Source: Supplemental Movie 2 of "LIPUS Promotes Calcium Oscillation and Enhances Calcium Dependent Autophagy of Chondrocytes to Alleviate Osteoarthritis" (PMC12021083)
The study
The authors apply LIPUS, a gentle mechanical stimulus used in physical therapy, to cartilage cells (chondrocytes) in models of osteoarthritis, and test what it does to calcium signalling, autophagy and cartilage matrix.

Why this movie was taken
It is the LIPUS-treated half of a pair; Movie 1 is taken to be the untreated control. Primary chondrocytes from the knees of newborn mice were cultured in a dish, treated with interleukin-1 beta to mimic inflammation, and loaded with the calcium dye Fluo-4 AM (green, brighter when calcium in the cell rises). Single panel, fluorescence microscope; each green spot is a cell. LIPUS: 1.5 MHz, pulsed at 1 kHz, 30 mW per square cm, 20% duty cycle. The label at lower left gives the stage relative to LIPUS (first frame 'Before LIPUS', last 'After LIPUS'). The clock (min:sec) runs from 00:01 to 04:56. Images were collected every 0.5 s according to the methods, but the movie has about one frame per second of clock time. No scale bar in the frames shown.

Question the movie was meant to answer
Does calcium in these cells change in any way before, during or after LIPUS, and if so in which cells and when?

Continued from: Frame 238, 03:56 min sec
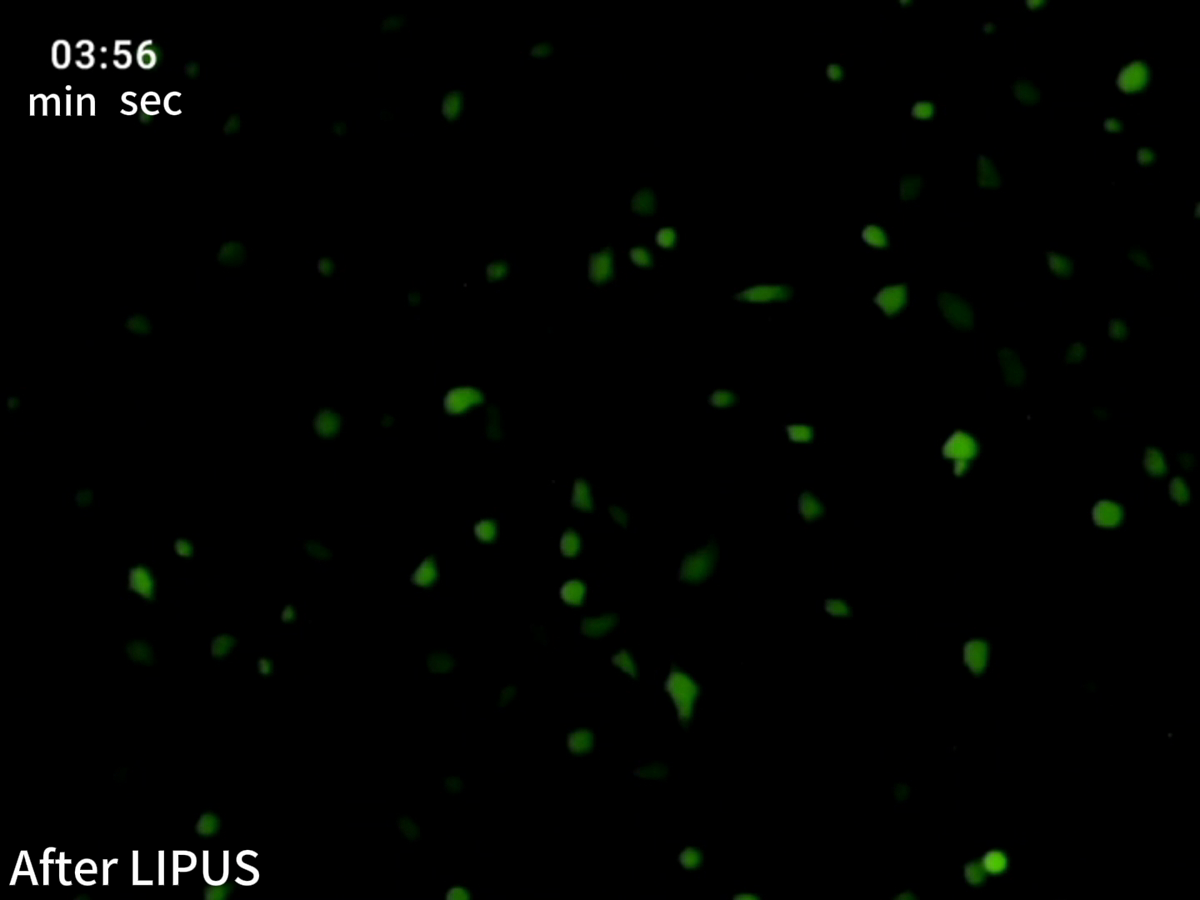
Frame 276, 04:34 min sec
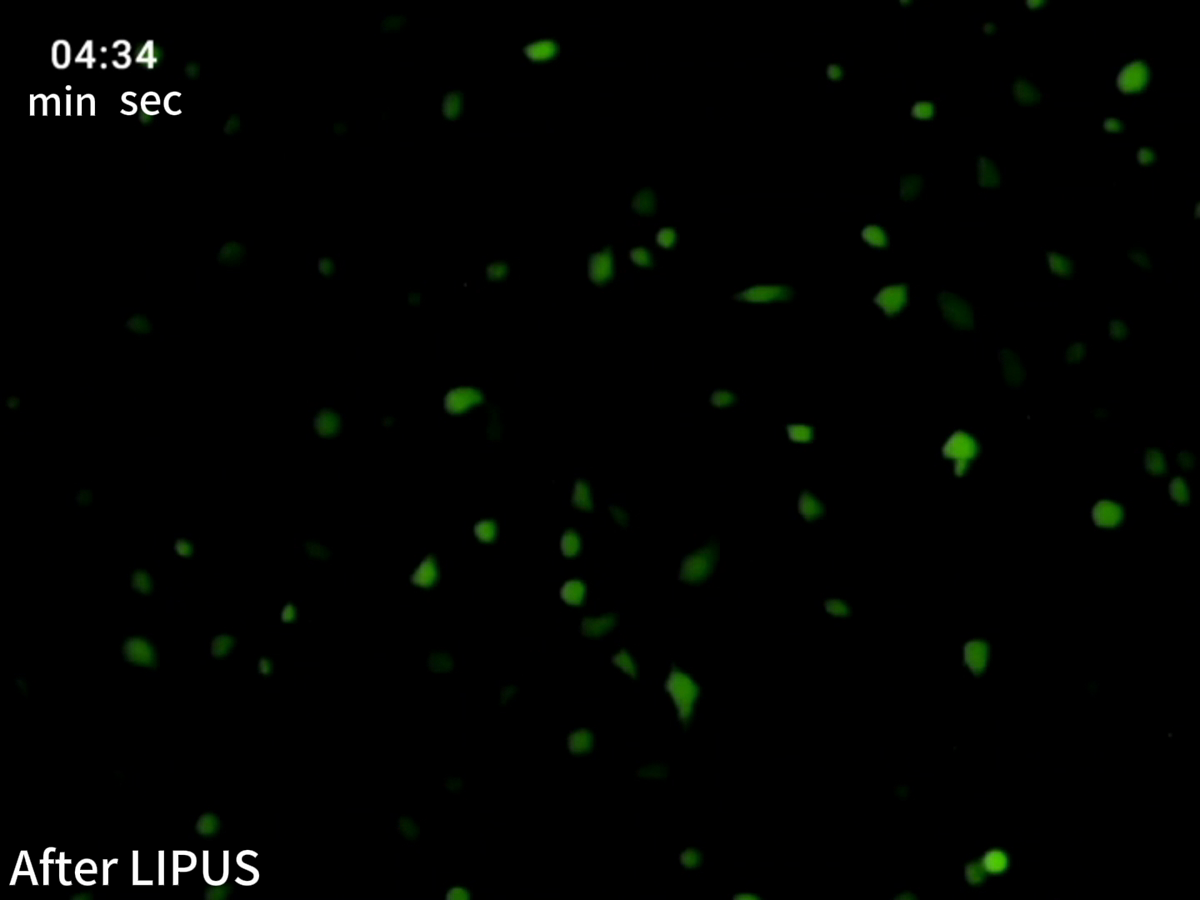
Chondrocytes still fire one at a time about three minutes after LIPUS ended, with new transients starting while older ones clear. A cell near the top, very dim until then, jumps about ten-fold in displayed signal within roughly two seconds at 04:24 and stays high at 04:34. So abrupt a rise would fit regenerative store release or a burst of channel entry better than slow leak.

The compact cell near the left edge falls steadily to a low level, ending an elevation of roughly two minutes, probably as entry wanes and SERCA and plasma-membrane pumps prevail. The dim cell just below it then brightens clearly between 04:28 and 04:34. Because this neighbour stayed low while the left-edge cell was at its highest, rapid relay between them is unlikely, although slow ATP signalling cannot be excluded. A small cell between the left-edge pair and the angular cell also brightens gradually from about 04:00. The upper-right cell that had been climbing peaks near 04:22 and turns down.

The other cells drift up or down without a common direction. Such late, scattered onsets look more like ongoing spontaneous activity than a response timed to LIPUS, but a long-lasting effect cannot be excluded from this dish alone.

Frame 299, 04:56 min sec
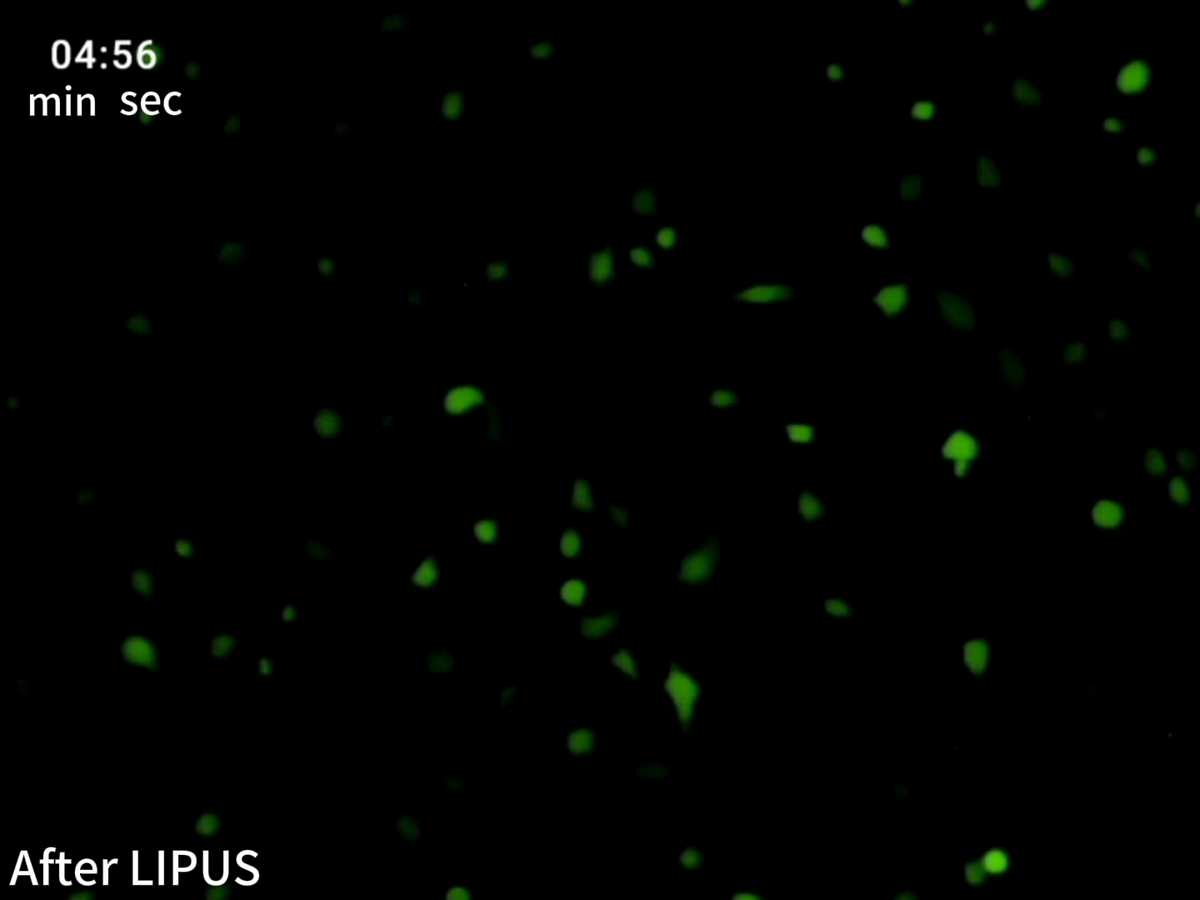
Chondrocytes end the recording still firing, now with three cells in the left-centre region rising within about five seconds. The angular cell left of centre climbs from about 04:35, peaks near 04:41 and has recovered by about 04:50, another transient from a cell that has fired repeatedly. The bean-shaped cell jumps at about 04:39 and partly recovers by 04:56. With its large rise near 02:40 and small one near 03:37, its onsets are about 58 and 61 seconds apart, which would fit slow store refilling and renewed release. A faint small cell well below them brightens at the same moment as the bean-shaped one but is nearly dim again by 04:48.

A compact cell lying between the bean-shaped and angular cells stays flat, so a direct relay is unlikely. Chance fits three active cells, though a released messenger acting only on sensitive cells cannot be ruled out.

The cell near the top that rose at 04:24 has lost most of its signal by 04:48, while the lower left-edge cell brightens further and stays elevated. Across the movie, a minority of cells fire before, during and after LIPUS, without a shared response or spreading wave and at no visibly different rate.

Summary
Chondrocytes keep cytosolic calcium low with SERCA and plasma-membrane pumps. In general, mechanical load can raise it through channels such as Piezo1 and TRPV4, and one study reports that LIPUS activates TRPV4 and calcium entry in mouse osteoarthritis chondrocytes [PMC11055729]. Here about one inflamed cell in five fired separate transients. Before LIPUS (00:30–01:30), a round cell near the top fired at 00:23, an angular cell was fading, and a right-edge cell had already doubled its signal by 00:28. During LIPUS, a round cell near the bottom rose from 00:32 and peaked at 00:44, followed by an upper-left cell (00:46), one above the centre (peak about 00:55), the top cell again (01:01) and a bottom-edge cell (01:07). An oval and the angular cell fired within about three seconds of switch-off. Firing then continued to the end, including the bean-shaped, left-edge, upper-right, top and lower-left cells. Meanwhile most non-firing cells dimmed until about 02:50. The channels and stores involved were not tested.

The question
Yes, calcium changes before, during and after LIPUS, but in scattered individual cells, with no abrupt shared rise at onset or offset and no spreading wave. The right-edge rise began before LIPUS; the bottom cell is the best candidate for a response, starting about two seconds after onset. Counting clear onsets gives three in the 29 seconds before, five in the minute during, seven in the minute after, and about four per minute later, so the movie shows no clear change in rate. The companion untreated movie is quieter: about 7% of 109 cells gave a clear transient, against 21% of 76 here. Since this dish was already active before LIPUS, that difference may belong to the dish rather than the ultrasound. One pair of movies and a 29-second baseline leave causation unanswered.

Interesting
1. Several cells fired repeatedly. The bean-shaped cell's three onsets came about 58 and 61 seconds apart, the top cell's about 39 and 45 seconds, while the angular cell was irregular. Store refilling could set such a pace. I am confident of the repeats but not of a rhythm, with only two intervals per cell. Spontaneous oscillation is known in cartilage explants and persists, in fewer cells, after interleukin-1 beta [PMC6331554]. Recordings of 20 minutes or more, with thapsigargin to block SERCA, would test it.

2. Transients ranged from about 10 seconds at half height in the upper-left cell to well over a minute in the left-edge cell, which also rose slowly, whereas the top cell rose within two seconds. The difference is clear; its cause is a guess, perhaps brief release versus sustained entry. Calcium-free medium should shorten the long ones if entry sustains them.

3. Non-firing cells were nearly level before LIPUS, then fell to about 60% of their starting signal by 02:50 and stopped falling, while those in the untreated movie stayed level over the same time. The dimmest cells lost proportionally most. Falling resting calcium or dye leak caused by LIPUS is possible, but a haze around the central cells was already shrinking before LIPUS and faded too, so optics, medium or display settings could explain it and confidence in a biological cause is low. A calcium-insensitive co-dye and a sham run with the transducer in place would separate these.

